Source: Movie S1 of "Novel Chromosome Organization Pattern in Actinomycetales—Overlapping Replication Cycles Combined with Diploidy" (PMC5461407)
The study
The authors ask how C. glutamicum, a rod-shaped actinobacterium that grows at its poles, organises its chromosomes and coordinates DNA replication and segregation with growth and division. They use fluorescent fusions, time-lapse microscopy and measurements of DNA content.

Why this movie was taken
It is part of the basic description of where chromosome origins lie in living cells. The native parB gene is replaced by parB-eYFP in an otherwise wild-type background (strain RES167). ParB binds parS sites near the replication origin, so the eYFP signal (green) marks origin regions. The grey image is a transmitted-light view showing cell outlines. It is a single panel. Cells grow in rich BHI medium in a microfluidic chamber at 30 °C, with one image every 5 min for a stated total of 225 min (45 frames). No clock or scale bar is visible in the two frames checked.

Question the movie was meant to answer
How many ParB-eYFP foci does a cell have, where are they along its length, and do their number and position change as cells grow and divide?

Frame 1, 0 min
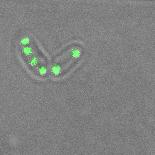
Each *C. glutamicum* cell is a rod that builds new wall at its poles and divides by a septum between them. From other work, ParB loads onto parS sites beside the replication origin and gathers into a dense complex; the ATPase ParA helps move newly copied origins apart, and the polar scaffold DivIVA tethers ParB at the poles. Because ParB-eYFP replaces native ParB, each focus reports at least one origin region, though sister origins lying close together would merge into one. The movie can therefore test how many origin clusters a cell keeps, and where, as it grows and divides.

Two rods meet at an angle, the V shape typical of sisters after snapping division in this genus, so they have probably separated recently, although that division was not filmed. One cell holds four ParB foci strung along its length, the outermost near the two poles. The other holds two, one toward each pole, with no focus between them. Both cells thus already have origins toward old and new ends. The four-focus cell has probably begun copying and separating its origins earlier, while the larger foci in its neighbour could hide unresolved sisters. Focus number alone does not give the number of complete chromosomes.

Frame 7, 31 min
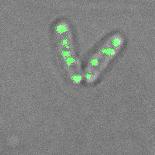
The right-hand cell, which began with two origin clusters, is now separating sister origins at both ends. The ParB focus beside its neighbour stretches by 10 min and sheds a second focus at 15 min, which is near midcell by 20 min. The cluster at the far pole then resolves into two, giving four foci. At each end one focus stays polar while its partner lies inward, as expected if DivIVA tethers one origin and ParA draws its sister away. This supports the earlier suspicion that the large foci hid sisters, though they may have been copied before filming or during it. Near-matching splits at both poles suggest two chromosomes initiating almost together.

The other cell keeps a ParB focus at each pole and now shows about five; its inner foci merge and resolve between frames, so the exact count is uncertain. In both cells the polar foci move apart as the rods lengthen, and neither cell visibly divides, so sister origins separate before the daughters do.

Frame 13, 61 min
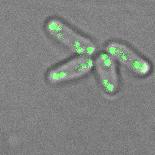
Both rods divide between 31 and 36 min, and the abrupt bend within each sister pair fits snapping division. In this species the peripheral wall ruptures around a finished septum in about 10 ms and leaves a hinge (PMC4999543). The septa were therefore probably under construction by 31 min, while sister origins were already apart.

Each daughter inherits ParB clusters toward both ends: the formerly inner origins now lie near the new poles, and the outer ones remain at the old poles. The upper-left daughter starts with three clusters, two of them in its new-pole half. No newborn therefore starts with a single origin cluster, which suggests replication cycles that span division.

As the daughters lengthen, their clusters separate again. The two daughters lying below show this best: the new-pole cluster resolves into two by 46–51 min, and the old-pole cluster splits or stretches by 51–61 min. Some pairs merge again between frames, so exact counts remain uncertain, but origin separation has clearly resumed within about 25 min of division.

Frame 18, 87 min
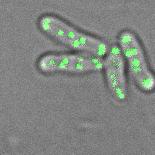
All four daughters are now spreading their duplicated origins along the rod while they elongate, and none visibly divides. In each, ParB stays at both poles while partner clusters move inward. The right-hand cell shows this most clearly: at 72 min each pole has a close pair, and by 87 min both inner clusters lie on either side of midcell. The gap between the far-pole partners nearly triples in 15 min while the cell lengthens by only about 15%, so growth alone cannot explain it; ParA-driven transport is the likely cause. At the other end the partners part by only about 15%, no faster than the cell grows, so the two ends are not moving their origins equally. If a septum forms between the inner clusters, they will mark the new poles, as they did last time.

The lower-left cell has about four spaced clusters by 77 min, and the one at its new pole looks double by 87 min, a hint of another replication round before division. The upper-left cell, longest of the four, reaches about six. The lower-middle cell's inner ParB signal is faint, probably because that cell tilts out of focus.

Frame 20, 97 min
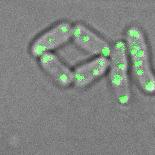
Two of the four cells divide between 87 and 92 min, about 55 min after their own birth, and the other two have not yet followed. Each dividing rod bends sharply at its middle within one 5-min interval, again fitting snapping division. The rods bend away from each other, which swings their previously separate outer ends together around a diamond-shaped space.

The septa partition origins that were already separated. The upper cell's roughly six ParB clusters become three per daughter, and the lower cell's four become two per daughter. In each case, the inner clusters flanking the division site become the new-pole clusters, as expected. In the lower pair, the right daughter's older-pole cluster resolves into two by 97 min. That cluster already looked double before division, so its sister origins were probably copied in the mother.

The undivided right-hand cell has resolved its two inner clusters into two pairs, giving about six. Origins thus multiply beyond four before division, supporting overlapping replication cycles, though merging foci keep the counts approximate.

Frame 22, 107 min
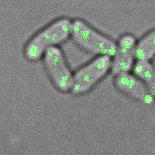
The two remaining cells divide between 97 and 102 min, about 65 min after birth and 10 min behind the first two, so division in the four cells is close in time but not synchronous. Each bends sharply at its middle within one 5-min interval. In the right-hand cell, the septum forms between the two inner ParB pairs, so each daughter inherits an already duplicated cluster at its new pole. The lower daughter's pair separates clearly by 107 min, while the upper daughter's still appears as one oval cluster. The middle cell's four clusters become two per daughter, and the lower daughter's new-pole cluster looks double by 107 min.

The earlier-born daughters are also separating origins again, within about 15–20 min of division. In the upper pair's right daughter, the single old-pole cluster stretches and then breaks into two or three. In the lower pair's right daughter, the new-pole cluster resolves into two, while the older-pole pair I called resolved at 97 min overlaps again. Origins probably cohere or drift together before lasting separation.

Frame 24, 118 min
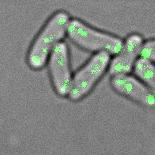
The four daughters born at 87–92 min are approaching four origin clusters each, while they lengthen by roughly a tenth and none divides. In the upper-left daughter, the stretched inner ParB signal resolves by 112 min into two clusters, one at midcell and one nearer the old pole, which persist at 118 min. Its neighbour holds a polar cluster and an inner partner at each end, so the "two or three" old-pole clusters I reported at 107 min have settled to two. In the lower pair, the right daughter's old-pole cluster and the left daughter's upper cluster open into pairs at 118 min. The upper cluster had already looked double at 107 min and closed by 112 min, so these separations are provisional.

The later-born daughters mostly still show two or three clusters, consistent with their 10-min lag. Their new-pole pairs part and touch again from frame to frame, and in the middle upper cell a new pair lies across the rod. Sister origins are probably still close enough to jostle, before sustained transport along the cell.

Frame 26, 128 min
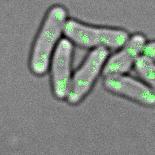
Origin segregation becomes more sustained in two of the four daughters born at 87–92 min, and none divides. In the upper pair's right daughter, both inner ParB clusters leave their polar partners and travel toward midcell, through 123 and 128 min. The polar-to-inner gaps grow by about 65% and 85% while the rod lengthens by only about a tenth, so growth alone is again too slow and ParA-driven transport is likely. In its neighbour the two inner clusters move apart after 123 min: one passes midcell toward the new pole, but the other falls back toward its old-pole partner.

In the lower pair, the right daughter keeps four clusters whose pairs widen, confirming the provisional split at 118 min. The left daughter's old-pole pair also persists, though faintly, but its new-pole origins remain in one broad cluster, so its two ends are out of step.

The later-born cells still lag. In the middle upper cell, the transverse pair lines up along the rod at 123 min while the other cluster splits, but both close up again by 128 min. The lower cell's new-pole pair also re-merges.

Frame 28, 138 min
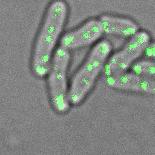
The upper pair's right daughter divides between 133 and 138 min, about 45 min after its birth, while its sister and the lower pair have not visibly followed. The rod bends sharply at its middle within one interval, again fitting snapping division. Its inner ParB clusters flanked midcell and were already stretched at 133 min. The left newborn now has three clusters, two of them in the new-pole half; the right has a new-pole cluster and an elongated old-pole one. The inner origins had therefore probably been copied again before division.

Two undivided cells show a similar pattern. The sister's midcell ParB signal resolves into a pair at 133 min, but the two draw closer by 138 min, so lasting separation is not shown. The lower pair's right daughter also reaches about five clusters. The lower pair's left daughter still has a broad cluster at one end.

Among the later-born cells, the lower one separates its new-pole pair again and this time keeps it apart. Its border with the cell above is now indistinct, so foci there cannot be assigned securely.

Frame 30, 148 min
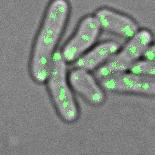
The lower pair's right daughter divides between 138 and 143 min, about 50 min after birth, with the same sharp bend, and its septum partitions origins unequally. The inner pair seen at 138 min falls on one side. That daughter then opens its old-pole cluster and holds four ParB clusters from 143 min, while its shorter sister keeps two, one at each pole. Some newborns thus start with sister origins already resolved, so replication and segregation probably overlap division rather than restart after it.

Its undivided sister's new-pole end catches up: the broad cluster stretches at 143 min and resolves into about three by 148 min, the innermost moving toward midcell, confirming that it hid several origins.

The upper-left cell, still undivided about 60 min after birth, opens its upper polar cluster at 148 min. Its midcell pair appears as one focus at 143 min and as two overlapping foci at 148 min.

Among later-born cells, the blurred border clears: the upper has about four clusters, and the lower at least three.

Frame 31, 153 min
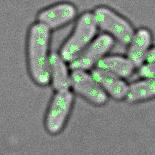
[153 min] Four septa give way within this single interval. The upper-left cell and the lower pair's left daughter divide about 60 min after birth, completing division of the four cells born at 87–92 min; two later-born cells divide after only about 50 min, erasing their lag. Each bends sharply. One snap may jolt neighbours whose septa are nearly finished, but chance could also explain the coincidence.

The septa again partition origins unequally. The upper-left cell divides off-centre: its midcell ParB pair falls to the longer daughter, which holds four clusters against two. The lower pair's left daughter yields three clusters in one newborn and a bright old-pole cluster plus a faint new-pole one in the other. The upper later-born cell gives about two each, the lower at least three each.

Meanwhile, the rightmost of the 133–138 min newborns resolves one end's cluster, its inner partner moving inward. The short newborn from 143 min also opens a pair, provisionally.

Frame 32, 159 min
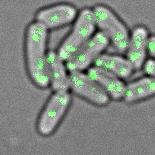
No cell visibly divides, but the cells that split just before 153 min are already drawing origins away from their old poles. The newborn at the colony's centre shows this best: its stretched old-pole ParB cluster opens into a polar focus and a bright inner one near midcell. In the small newborn beside the long left cell, a focus shows between its old-pole cluster and midcell. The mother had a faint focus at about the same distance from that pole before dividing, so this is probably an inherited origin coming back into focus rather than a new split. The four-cluster cell from 143 min also re-separates its upper pair.

Inner origins do not simply advance. In the rightmost 133–138 min newborn, the inner cluster falls back toward its old-pole partner, so the inward movement I reported was not yet lasting. In the lower later-born newborn nearest the centre, the middle cluster now lies against the new-pole one. Unanchored origins probably wander before settling, while polar ones stay tethered. Outer foci dim in two cells, probably through defocus.

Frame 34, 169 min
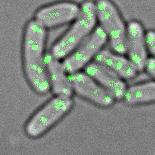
No cell visibly divides. Instead, cells are spreading sister origins into spaced arrays, giving sustained segregation where clusters wandered before. In the long left cell, the gap between the upper ParB pair about doubles by 169 min while the rod lengthens by only about 15%, so growth alone is too slow and ParA-driven transport remains likely. Its inner clusters look stretched, perhaps another duplication. In the left 133–138 min newborn, the old-pole pair, which had barely been resolved, parts until its gap is about 70% wider at 169 min. The pair at the other end does not widen, so the two ends again segregate out of step.

A short cell right of the colony's centre splits its middle cluster at 164 min, and all four clusters are almost evenly spaced by 169 min. Mutual spacing along the nucleoid could set this pattern.

The small newborn's middle focus persists, which supports a real origin there. The top-left cell's foci fade to one blur, probably from defocus rather than ParB loss.

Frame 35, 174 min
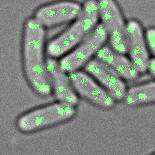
No cell visibly divides, while sister origins keep separating across the colony. The small newborn beside the long left cell shows directed movement best. Its middle ParB focus passes midcell and now lies about two-thirds of the way to the new pole, though its outer foci are no farther apart, so growth cannot have carried it. ParA-driven transport probably did, delivering one sister toward the pole opposite its tethered partner.

Two neighbouring cells near the colony's centre now show four clusters each: one opens its large polar cluster into a pair, and the other's faint inner focus brightens while its opposite pair parts slightly. A cell farther right splits one end cluster, giving three.

Even spacing does not hold: the short cell's four clusters regroup into two pairs with a wider midcell gap, weakening my mutual-spacing idea. The long left cell's stretched inner clusters round up again, so duplication there remains unproven. The top-left cell's signal returns as three foci, so the fading was defocus; only two were resolved there at 153 and 164 min, so one origin may have split meanwhile.

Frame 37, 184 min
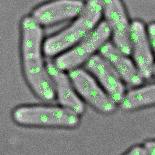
No cell visibly divides, but origins continue to separate, and several cells now place their inner clusters near midcell, as earlier cells did before septa split. The long cell at the colony's upper right shows this best: both inner ParB clusters leave their polar partners, and the lower polar-to-inner gap nearly doubles, mostly after 179 min. The inner two now lie close together at midcell. If a septum forms between them, they would mark its new poles.

Two cells gain clearer partners. The lower-left cell's paired end resolves, giving four clusters, and a cell near the centre opens its end cluster into two. The long left cell shows about six, with a faint focus near midcell; another round of duplication is likely, though seen in only one frame.

The short cell's clusters return to nearly even spacing, so its regrouping at 174 min was temporary. In the small newborn, the middle focus holds its relative position as the cell elongates, suggesting that its directed transport has paused.

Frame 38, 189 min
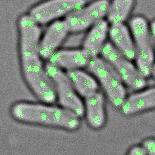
Four cells complete division within this interval, all about 45–50 min after birth, each bending sharply at its middle as in earlier snaps. This is the second burst of four. The dividing cells are neighbours, so a snap could trigger others whose septa are ready, but all four were born within 10 min of each other, which could alone cluster their divisions.

The long cell at the upper right fulfils the prediction from 184 min: its septum forms between the two inner ParB clusters, which now mark the new poles, and the lower daughter's new-pole cluster looks double. The four-cluster cell beside the small newborn gives two to each daughter. The two long diagonal cells partition less evenly, with about two clusters in each lower daughter and four in each upper one, although one lower daughter's broad new-pole cluster may hide sisters. Each septum thus separates origins already segregated, whatever their number.

The long left cell remains undivided. Its lower polar pair parts further, while its midcell focus persists and the cluster above fades, so its sixth origin cluster remains uncertain.

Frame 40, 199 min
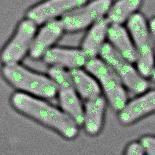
The long left cell divides between 189 and 194 min, about 40 min after birth, bending sharply as earlier cells did. Its septum forms between the faint midcell ParB cluster and the broad one beside it, so both now lie on the new-pole sides. In the upper daughter, the formerly faint signal appears by 194 min as an inner cluster and a dimmer new-pole partner, which stay distinct at 199 min. That supports a genuine origin there, already copied or copied soon after division, and strengthens the sixth cluster I doubted. The lower daughter keeps three.

The small newborn also kinks and narrows between its upper cluster and middle focus, perhaps its own division, but its border is too crowded to be sure. Its single old-pole cluster has opened into at least two.

The undivided lower-left cell draws its inner clusters together near midcell by 194 min; one then dims, probably through focus. In the central newborn, the broad new-pole cluster rounds up again, leaving hidden sisters unproven.

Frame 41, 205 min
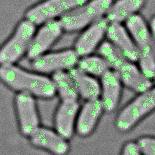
Two cells divide within this interval, each folding sharply at its middle. The septum of the lower-left cell forms between its inner ParB clusters, which had gathered at midcell. Each daughter inherits two, and the inner focus that had dimmed reappears as a broad new-pole cluster, supporting focus rather than loss. A four-cluster cell right of the colony's centre also gives two to each daughter. In its upper daughter the inner cluster is broad and still short of the new pole, perhaps because it holds unresolved sisters or is not yet tethered.

The small newborn that kinked at 199 min now bends more strongly at the same place, making its own division likely, with about three clusters on one side and two on the other.

Origins separate elsewhere too: a cell at the colony's upper right resolves its broad end cluster into a polar focus and an inner partner. The straight diagonal cell nearby, whose four clusters were nearly evenly spaced at 184 min, stays undivided as its inner signals stretch into about six foci, probably duplicated sisters, though seen in one frame.

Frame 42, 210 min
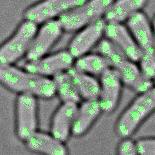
[210 min] No further cell visibly divides, but the small newborn's suspected division is now convincing: its lower daughter has a distinct rounded end at the bend and leans away, keeping two ParB clusters, while the crowded upper daughter holds about three.

Elsewhere, cells born in the recent bursts are again separating origins. Two neighbouring cells left of the colony's centre show this best, each resolving one end's cluster into a polar focus and an inner partner, giving three clusters each. ParA probably draws the inner sister away while its partner stays tethered. In the lower-right cell the inner cluster stretches and partly resolves, suggesting a fourth; in the long left cell's lower daughter, the outer cluster lengthens. Both are provisional.

The straight diagonal cell regroups from about six foci into four rounded clusters and remains undivided, so the six I counted were not a lasting separation. Its neighbour's pairs also merge. Sister origins may still lie close enough to jostle.

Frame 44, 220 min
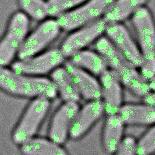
Two more cells divide, each folding sharply at its middle within 5 min. The upper-left cell snaps between 210 and 215 min, giving two ParB clusters to one daughter and at least two to the other, which runs partly out of view. The lower-right cell follows by 220 min, about 65–70 min after birth. It had reached about five clusters just before, bearing out the fourth suspected at 210 min, and its daughters now keep clusters toward both ends, with dim signal beside the horizontal daughter's new-pole cluster that may be a sister. The straight diagonal cell again shows about six clusters, now in two groups of three on either side of midcell; no fold is visible, though its border is crowded.

Elsewhere, one cell at the colony's upper right moves from two clusters to four: both end clusters open into close pairs at 215 min. Both polar-to-inner gaps then widen by about half or more, far beyond the cell's lengthening, so ParA-driven transport is again likely. In the leftmost cell, an inner pair lying across the rod lines up along it and spreads. The long left cell's lower daughter resolves its outer cluster, reaching about five and supporting the provisional split at 210 min.

Several short newborns still hold two, so sister separation remains out of step across the colony.

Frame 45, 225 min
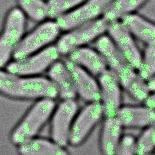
The cell at the colony's right edge divides in this last interval. Its long rod folds sharply into two, and the stretched inner ParB signal near its middle passes to the upper daughter as a broad new-pole cluster, perhaps unresolved sisters. The lower daughter lies partly out of view, so its origins cannot be counted.

Two of the short newborns still holding two clusters at 220 min now separate sister origins: in each, the cluster at the lower end opens into a close pair while the opposite cluster stays single. The two ends of a cell can thus segregate out of step, though one frame makes these splits provisional.

In three older cells at the left, inner ParB signal gathers into a broad mass near midcell, possibly preceding a septum as before. The long left cell's lower daughter is one of these, so the five clusters I counted at 220 min did not stay resolved. Across the movie, origin number rises before division and is shared out by it, without returning to one cluster.

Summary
*C. glutamicum* keeps origin clusters at both poles while newly separated sisters move inward, then a septum shares them out. From other work, two origins stay tied to polar DivIVA while ParABS moves sister origins toward the future septum (PMC7083940); neither DivIVA nor ParA is labelled here. The two starting rods held four and two ParB foci. By 31 min the two-focus cell had resolved both polar clusters, before both rods divided at 31–36 min. Later divisions came at 87–102 min, 133–153 min and, in overlapping generations, from about 184 min to the end. Each was a sharp bend within 5 min, as in snapping division. Inner clusters usually flanked the septum and became new-pole clusters, while outer ones stayed at old poles. Separation often resumed within 15–25 min of birth, and some newborns already had resolved extra clusters. Several gaps between foci widened faster than the cell lengthened: one nearly tripled at 72–87 min while its cell grew about 15%, and two grew by 65–85% at 118–128 min, so growth alone did not move the origins. Inner foci often re-merged before lasting separation; polar foci moved less.

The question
The movie answers position and change clearly, number only partly. Cells show two to about six ParB foci. Newborns usually have two or three, sometimes four, and cells commonly reach four or more before dividing. With two foci, one lies toward each pole; extra foci lie between, often near midcell before division. The frame at 0 min shows both patterns; 107 min shows newborns resolving clusters; 153 min shows two- and four-cluster daughters; 189 min shows a four-cluster cell that later gives two to each (205 min). Number rises with growth and falls at division, with no secure return to one. Merging and defocus make counts approximate. Foci alone cannot distinguish two complete chromosomes from overlapping replication; other work describes this genome as diploid (PMC7083940), and terminus labels and DNA-content measurements could test both.

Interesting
1. Sisters can inherit unequal focus numbers, such as four versus two at 153 min, where the longer daughter received more. Division may not wait for equal origin numbers. The unequal counts are fairly secure, unequal origin copies much less so, since foci merge. Labelled origins and termini in 3D, with sister interdivision times, would test whether inheritance sets the next cycle.

2. Four cells divided in each of two 5-min intervals (148–153 and 184–189 min). One snap might mechanically trigger neighbours with finished septa; in *Streptomyces*, adjacent spores in one hypha can snap in rapid succession (PMC4999543). Similar ages could also explain it, especially in the second burst, whose four cells were all born within 10 min; confidence in triggering is low. Faster imaging with a septum marker, comparing touching and isolated cells, would test it.

3. The two ends of a cell often separate sisters out of step (87, 128, 169 and 225 min), and inner foci can retreat (128 and 159 min). Initiation timing, sister cohesion or tether strength may differ between poles. Asynchronous resolution is fairly sure, its cause unknown. Replisome imaging with tracked pole age, plus ParA and DivIVA mutants, could separate these explanations.

